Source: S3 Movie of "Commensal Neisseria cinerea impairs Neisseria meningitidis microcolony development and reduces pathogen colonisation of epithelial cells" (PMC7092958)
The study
The authors look at how the commensal bacterium Neisseria cinerea interacts with human airway epithelial cells (A549 line) in culture, what its type IV pili do there, and whether it affects the related pathogen Neisseria meningitidis on the cell surface.

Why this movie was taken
It is part of the live imaging of N. cinerea on epithelial cells. An A549 monolayer was infected with two N. cinerea 346T strains together, each at 50 bacteria per cell: wild type expressing sfCherry (red) and the pilus-deficient mutant ΔpilE1/2 expressing GFP (green). No N. meningitidis is present. Single view: phase contrast (grey) merged with both fluorescence channels, on an EVOS FL Auto microscope at 37°C and 5% CO2. According to the methods, bacteria were left on the cells for 1.5 h and washed before imaging. One frame every 10 min; stated length 16 h (the file has 103 frames, so the exact start and end times are unsure). No clock is printed. Scale bar 75 µm.

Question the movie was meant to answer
When both strains are on the same cells, how is each arranged over time, and where do the pilus-deficient bacteria lie relative to the wild type?

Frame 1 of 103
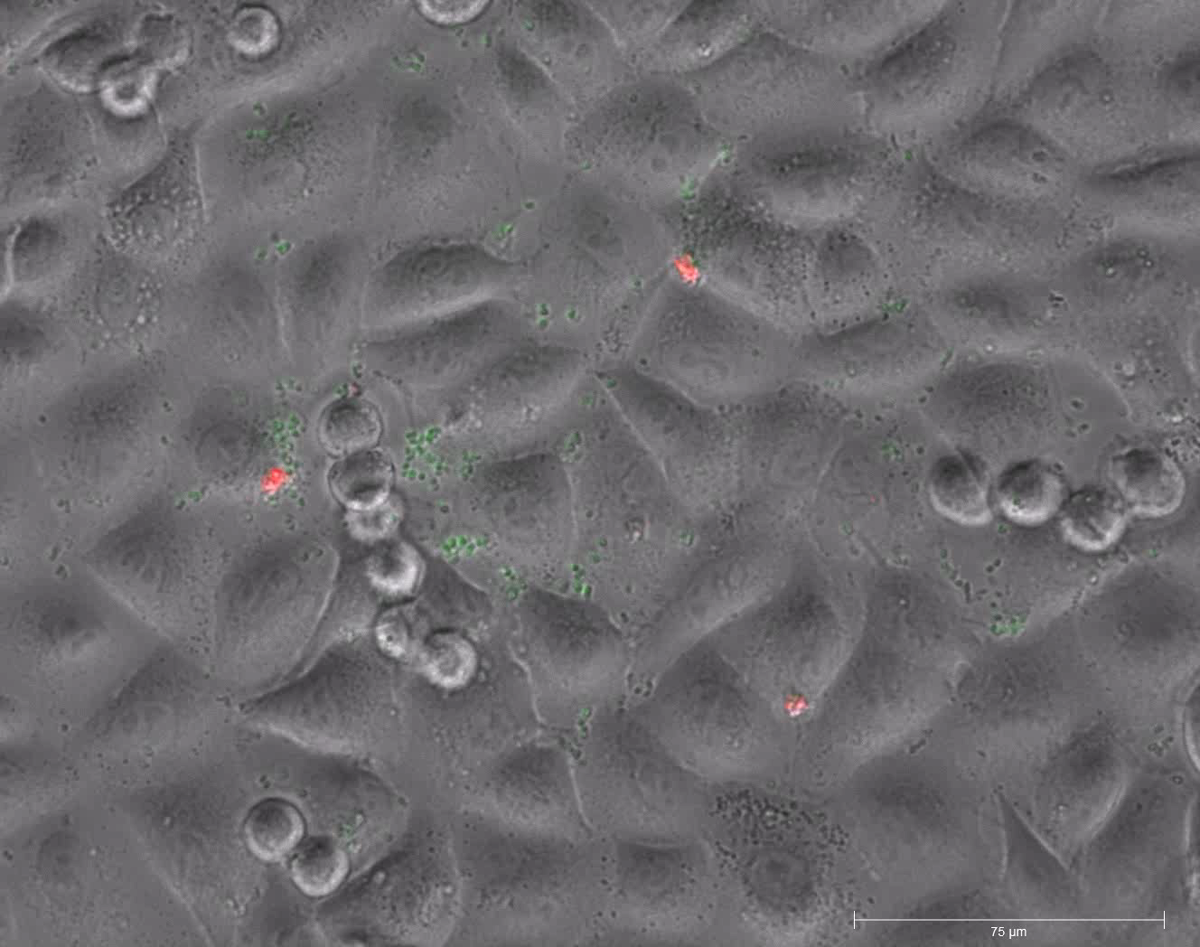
Two strains of a commensal Neisseria share a living A549 epithelial sheet, and they differ in whether they can make type IV pili. In related Neisseria, these retractile fibres bind host surfaces, pull cells across them and tie neighbouring bacteria into microcolonies. Wild type (sfCherry) should have all of this; ΔpilE1/2 (GFP) lacks the pilin subunit and must hold on with other surface adhesins. Co-infection asks whether pili set each strain's arrangement, and whether piliated microcolonies take in or exclude pilus-less neighbours as both grow.

The strains already differ. Wild type sits in three main compact foci roughly 5–7 µm across, too tightly packed to resolve single cells. ΔpilE1/2 is scattered over many epithelial cells as single cocci, pairs and loose patches whose members remain distinct, so attachment that survived washing did not require pili. One mutant patch borders a wild-type focus without obvious mixing. With equal inocula, wild type's few sites probably reflect clumping before or soon after landing, although uneven wash-off could contribute. Some dark dots lack clear fluorescence, so they could be dim bacteria or host granules.

The monolayer is largely spread and continuous. Its rounded, bright-edged cells could be dividing, dying or loosely attached; one frame cannot tell.

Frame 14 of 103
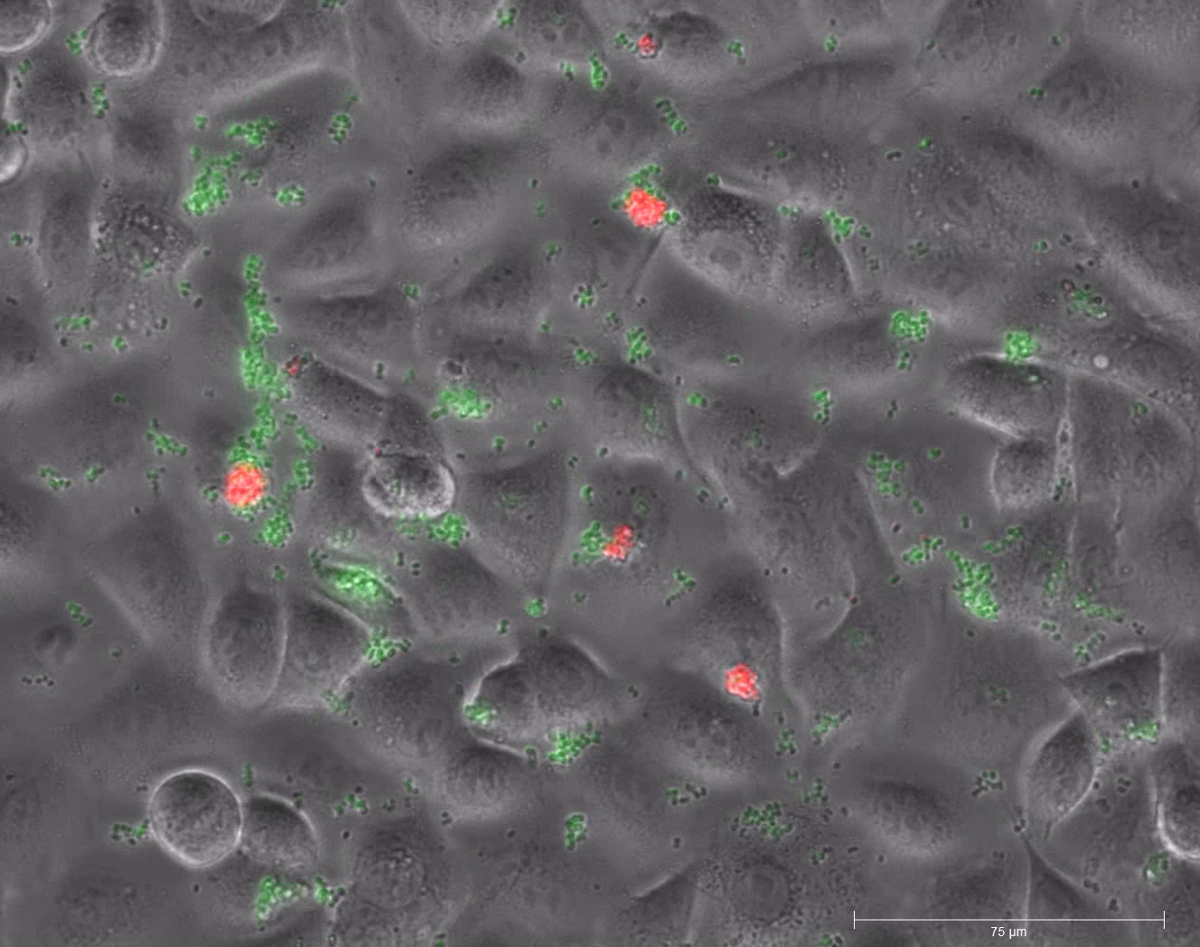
Both strains are multiplying on the epithelium over these roughly 130 minutes, but they build different structures. Wild type grows mostly in place: its main foci widen to about 8–11 µm while staying compact, and weak initial signals develop into further small clusters. This fits dividing cells being retained by pilus–pilus contacts, although recruitment could contribute. ΔpilE1/2 makes many more looser patches whose cocci stay resolvable. Its daughters probably remain near their parents through other adhesins, so lacking pili does not prevent clustering here.

Host movement also shapes the mutant's layout. Patches beside spreading epithelial cells are displaced and gathered into a long band that reaches a wild-type focus, probably passively. Mutants border several wild-type foci without obvious mixing, which suggests exclusion, though separate clonal growth could look the same.

Several rounded A549 cells have flattened, so those were not dying; recent division or incomplete attachment fits better. Many earlier dark dots were probably dim bacteria.

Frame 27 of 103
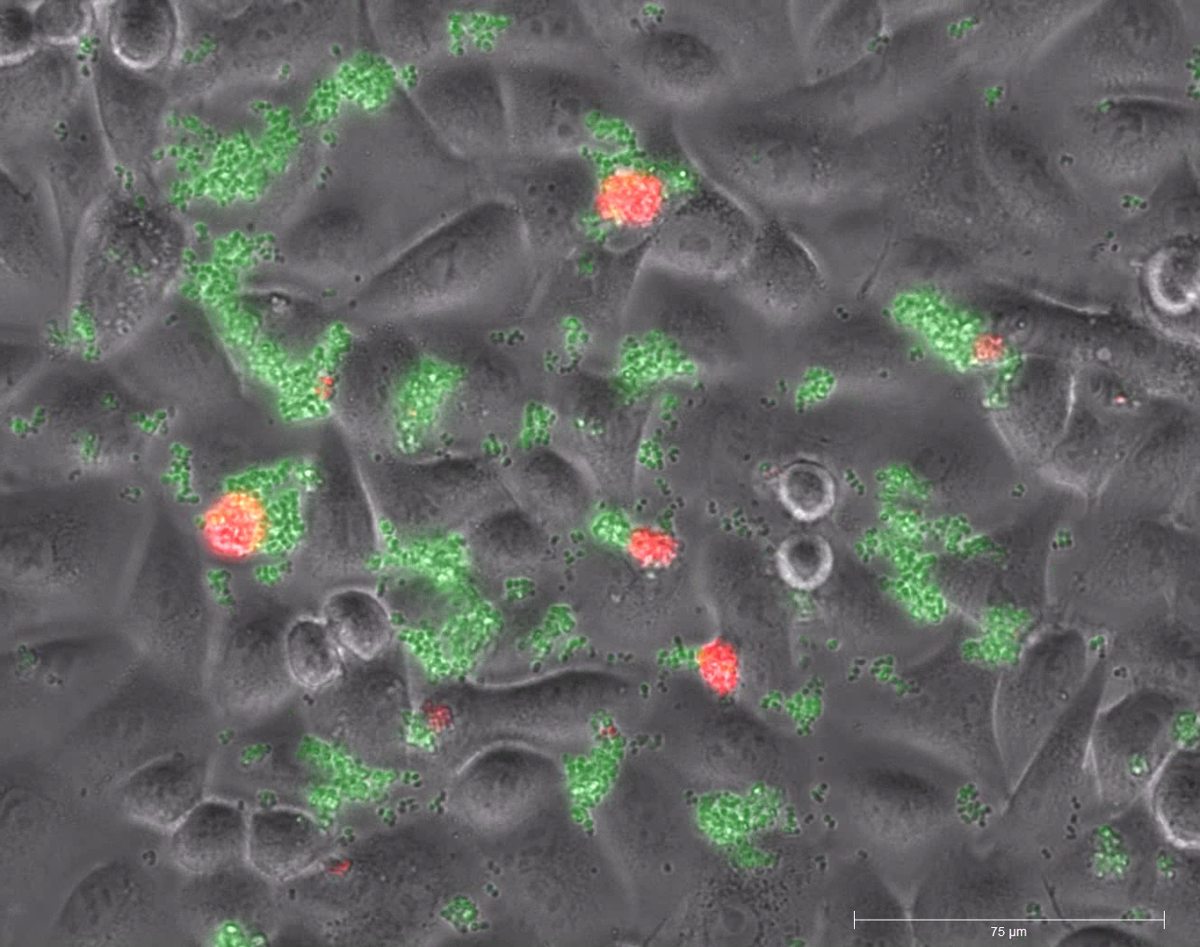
Both strains keep multiplying, and their expansion now brings them into contact at more sites without blending them. Wild-type foci stay compact while the larger ones reach about 14–16 µm, as expected if pili hold daughters together. ΔpilE1/2 patches spread and fuse into irregular sheets, some curving around one side of a focus. One small wild-type cluster and a mutant patch start apart and meet as they are displaced, yet remain side by side, so their boundary is not simply left over from where they landed. Yellowish rims on the largest foci could be mutants overlying or entering the edge, or merged out-of-focus light. Retention is imperfect: a small wild-type cluster is lost from its original site, perhaps detached or carried off.

The epithelium is also proliferating. Several A549 cells round up, split into paired daughters and, in some cases, flatten within about an hour and a half, supporting mitosis for much of the rounding. Host movement probably reshapes mutant patches too; the long band has separated from its large wild-type focus.

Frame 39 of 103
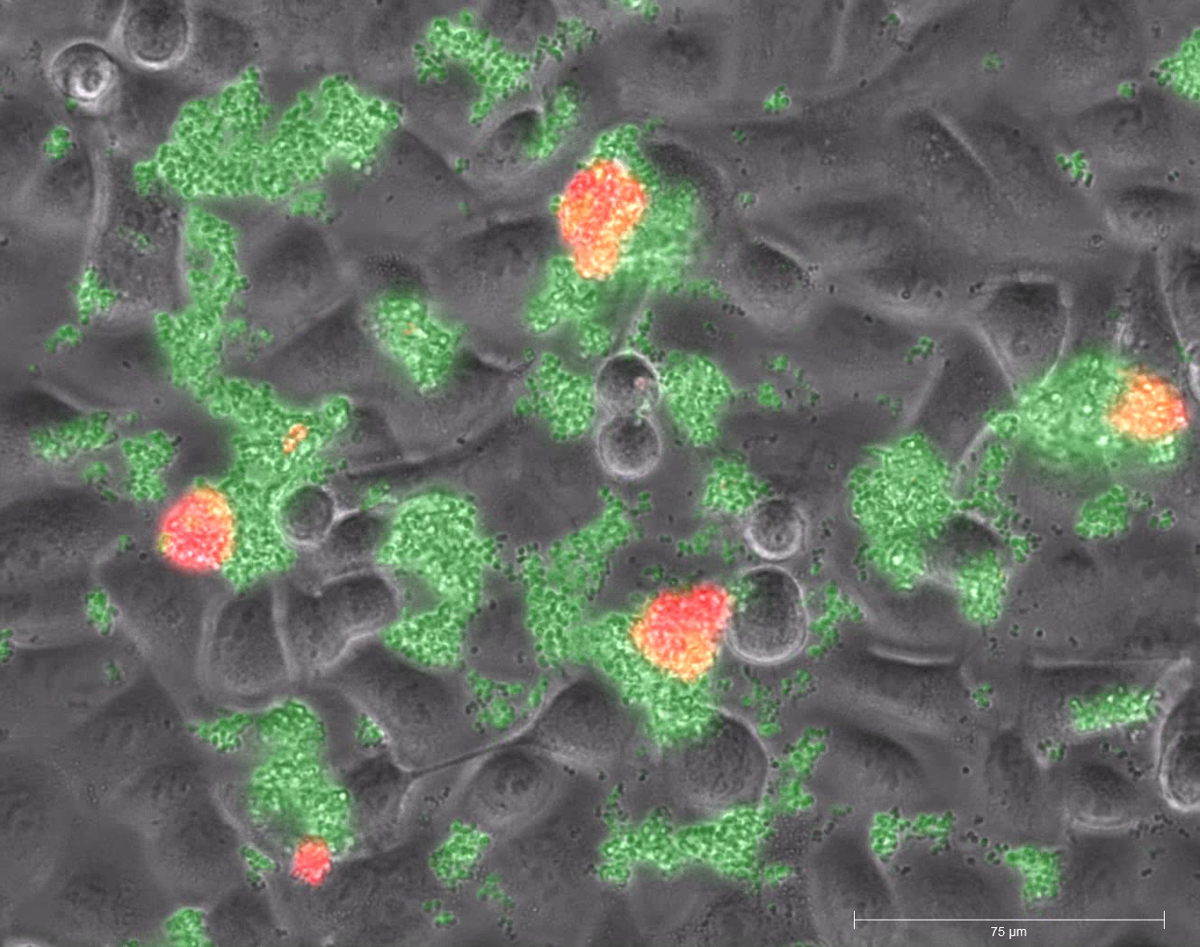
Wild-type foci now grow by fusing as well as by division. Two central foci join within about an hour; a third cluster, about 8 µm wide, appears abruptly nearby and is absorbed half an hour later, and the product becomes a compact mass about 23 µm across. Pili probably tie the piliated cells together while retraction lets them rearrange, as in the liquid-like microcolonies of related Neisseria.

Mixed units also relocate whole. A small focus and its adjoining ΔpilE1/2 patch jump about 36 µm and turn around in one 10-minute step. An hour and a half later they vanish as the upper focus, over 40 µm away, gains a wild-type lobe and flanking mutants, so they probably merged there. A larger wild-type aggregate and a broad mutant sheet also arrive from beyond the field edge. Such jumps exceed a single pilus's reach, so detachment with flow or host movement probably carries them. Mutants seem to travel with wild type yet stay on its flank, which favours sorting by unequal adhesion over separate clonal growth alone. GFP overlaps the cores as soon as mutants arrive, too fast for mutants to have grown inside.

Mutant sheets elsewhere thicken without wild type, and A549 cells still divide.

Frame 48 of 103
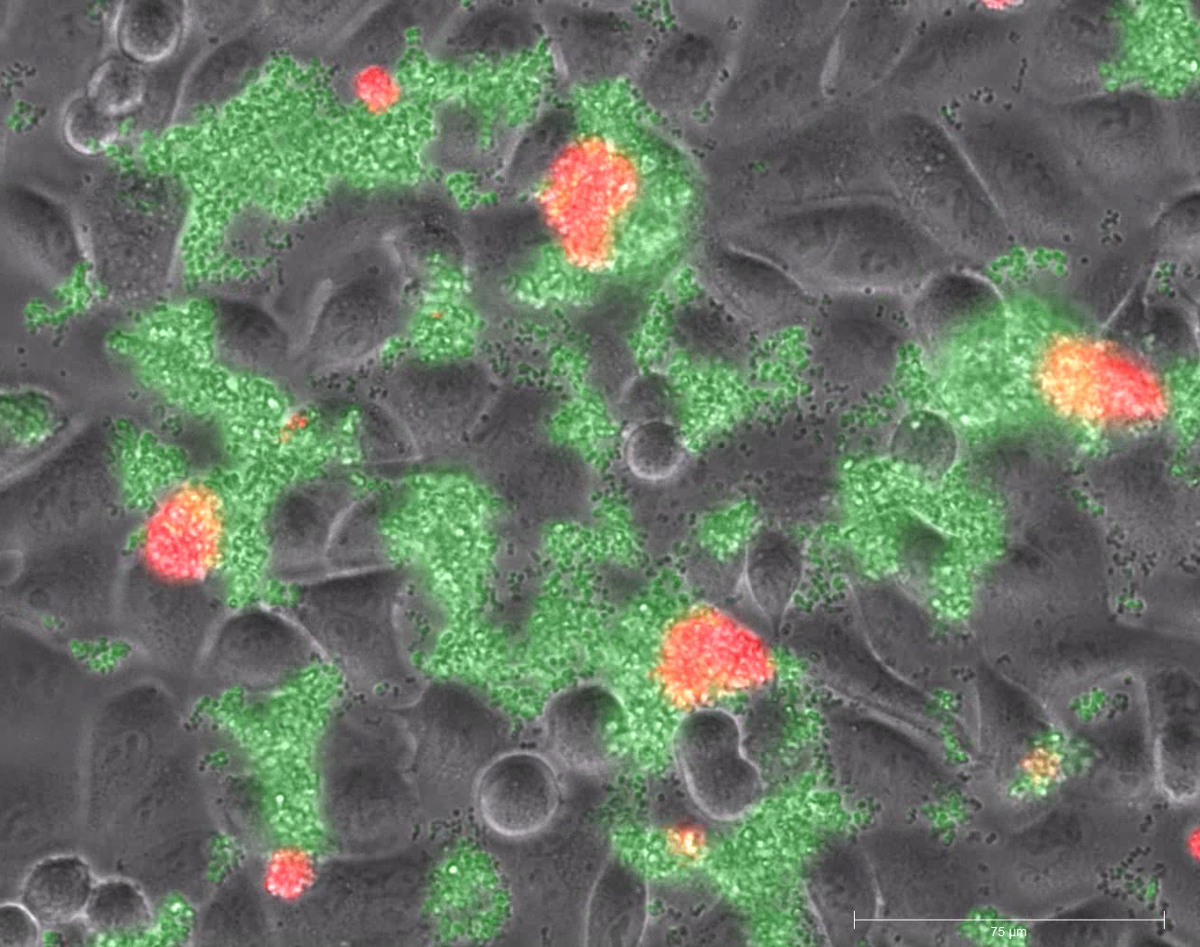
Wild type now spreads by relocating whole aggregates, as well as by growing in place. One compact cluster enters at the field edge, moves about 20 µm in 10 minutes, then slows as it lodges in a ΔpilE1/2 sheet. Another appears between frames on bare epithelium and meets a mutant strip some 20–30 minutes later; the strip shortens into a patch around a small mixed-looking core. Such sudden arrivals fit detachment and resettling, probably with pili holding each cluster together, although rolling, flow or host movement could carry them. They also show that strain contact need not date from initial landing.

ΔpilE1/2 sheets thicken and fuse, one spanning about 100 µm, and still flank the large wild-type cores, which keep free faces elsewhere. The rightmost core lengthens from about 19 to 33 µm and doubles in area while its neighbours expand by about 20%. Most of the gain comes in three abrupt steps at its GFP-free outer end, so capture of wild-type clusters explains it better than division. GFP overlap stays on its mutant-facing half.

A549 rounding reshapes these links: a mutant bridge forms beside that core, then narrows around a rounded cell. Beneath the central core, a host cell that rounded up early in the interval pinches into two lobes, as in cleavage, though overlap with a neighbour could look similar.

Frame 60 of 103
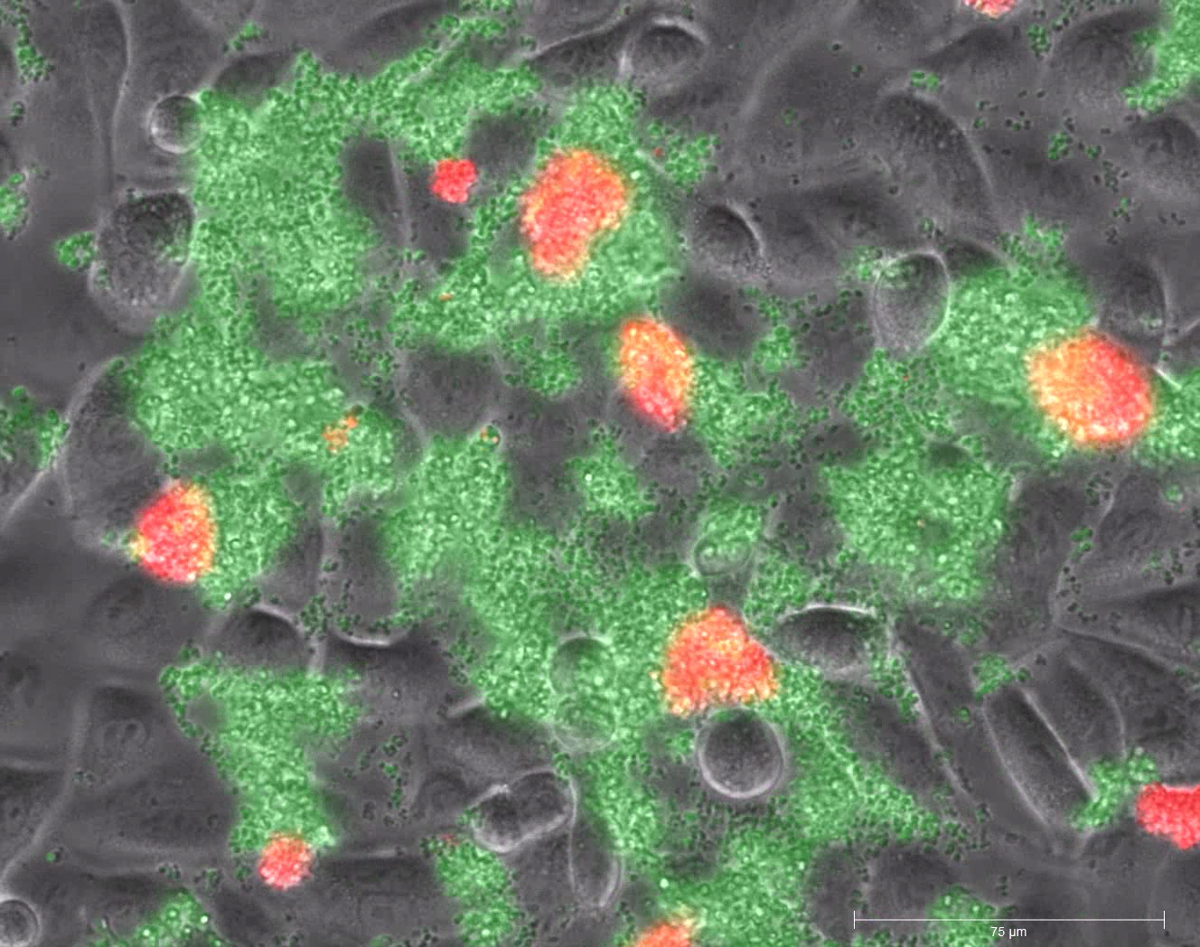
Wild type keeps consolidating by aggregate capture and fusion. A new cluster with strong GFP overlap settles beside a rounded host cell within 20 minutes; about an hour later a second appears next to it, and within another 20 minutes they form one ellipsoid about 28 µm long. That is too fast for growth, so pilus contacts probably pull the clusters together. Meanwhile two small mixed foci vanish from their sites, having detached, moved or joined neighbours; a large wild-type aggregate slides in beside one site.

A small wild-type cluster leaves its ΔpilE1/2 sheet, moving unevenly some 30 µm net onto nearly bare epithelium without an obvious mutant skirt. Strain association is therefore separable, and the mutant border probably reflects weak adhesion or proximity.

ΔpilE1/2 sheets broaden and join around the persistent cores. Two rounded A549 cells divide, one within a mutant sheet. The host cell beneath the central core stays two-lobed for about 40 minutes, then turns oval and becomes a single sphere without separating; failed cytokinesis would look like this, although overlap with another cell cannot be excluded.

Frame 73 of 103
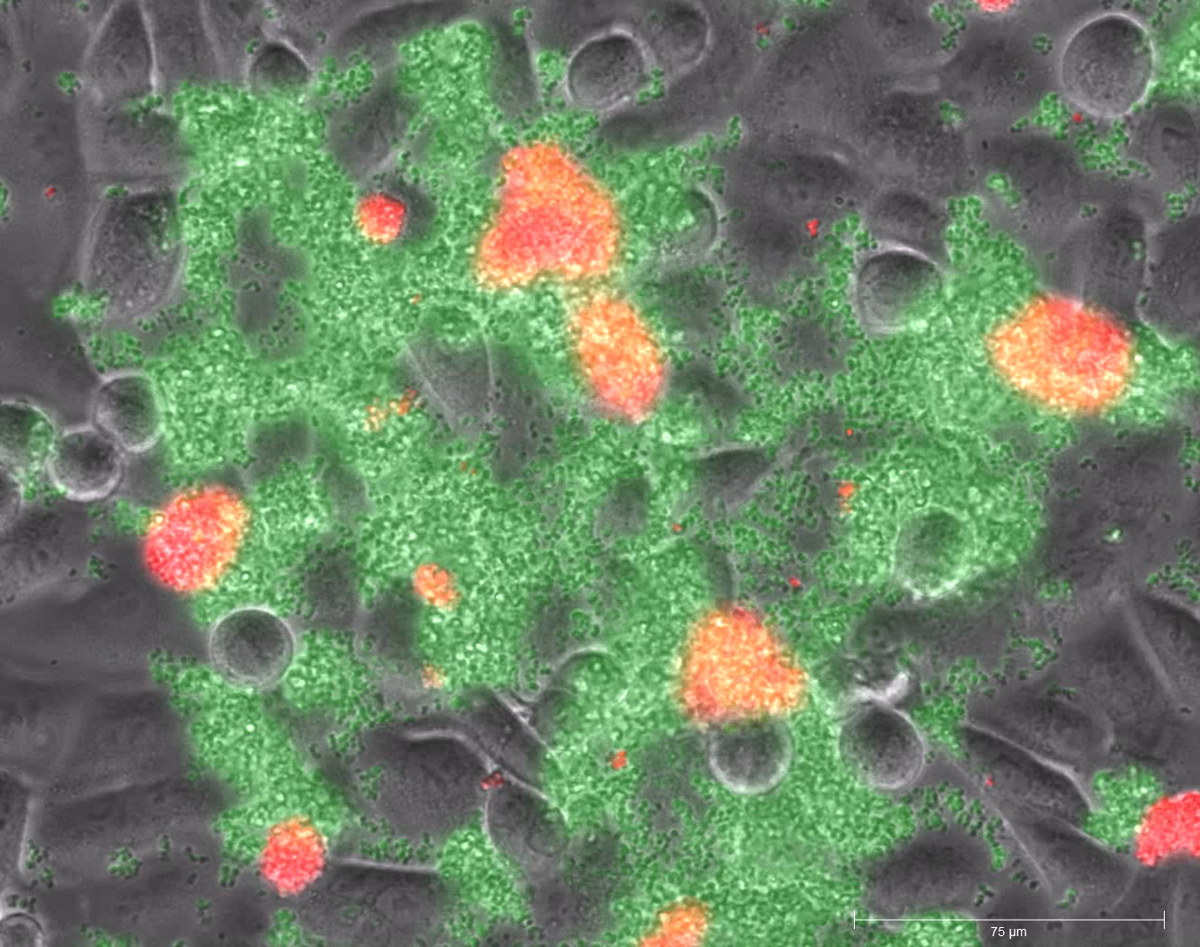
Wild-type aggregates are now large enough to bridge to one another. The ellipsoidal core stays put for nearly two hours, then shifts about 12 µm within 10 minutes and touches the upper core at a narrow neck. The abrupt step suggests a pull, probably from pilus retraction once contact was made or from movement of the host cells beneath; it is not yet full fusion. Earlier, the upper core itself gains about a fifth of its area in one 10-minute step as a wild-type lobe appears at its far end, too fast for growth and so probably a capture. It then reshapes into a triangle about 35 µm wide.

ΔpilE1/2 sheets fill many of the gaps between cores into a near-continuous mat that encloses most central ones, while several outer cores keep a free face. GFP overlaps more of the core area, so mutants probably lie over, under or within the margins. Tiny wild-type specks become more numerous, fitting shedding or fresh settlement.

Rounded A549 cells at the left edge bleb, then resolve into smaller spheres, consistent with division. One beside the central core divides, and within an hour a daughter shrinks into a bright, irregular body, probably dying. The cell beneath that core, rounded for over five hours apart from its two-lobed phase, has taken longer than a normal mitosis.

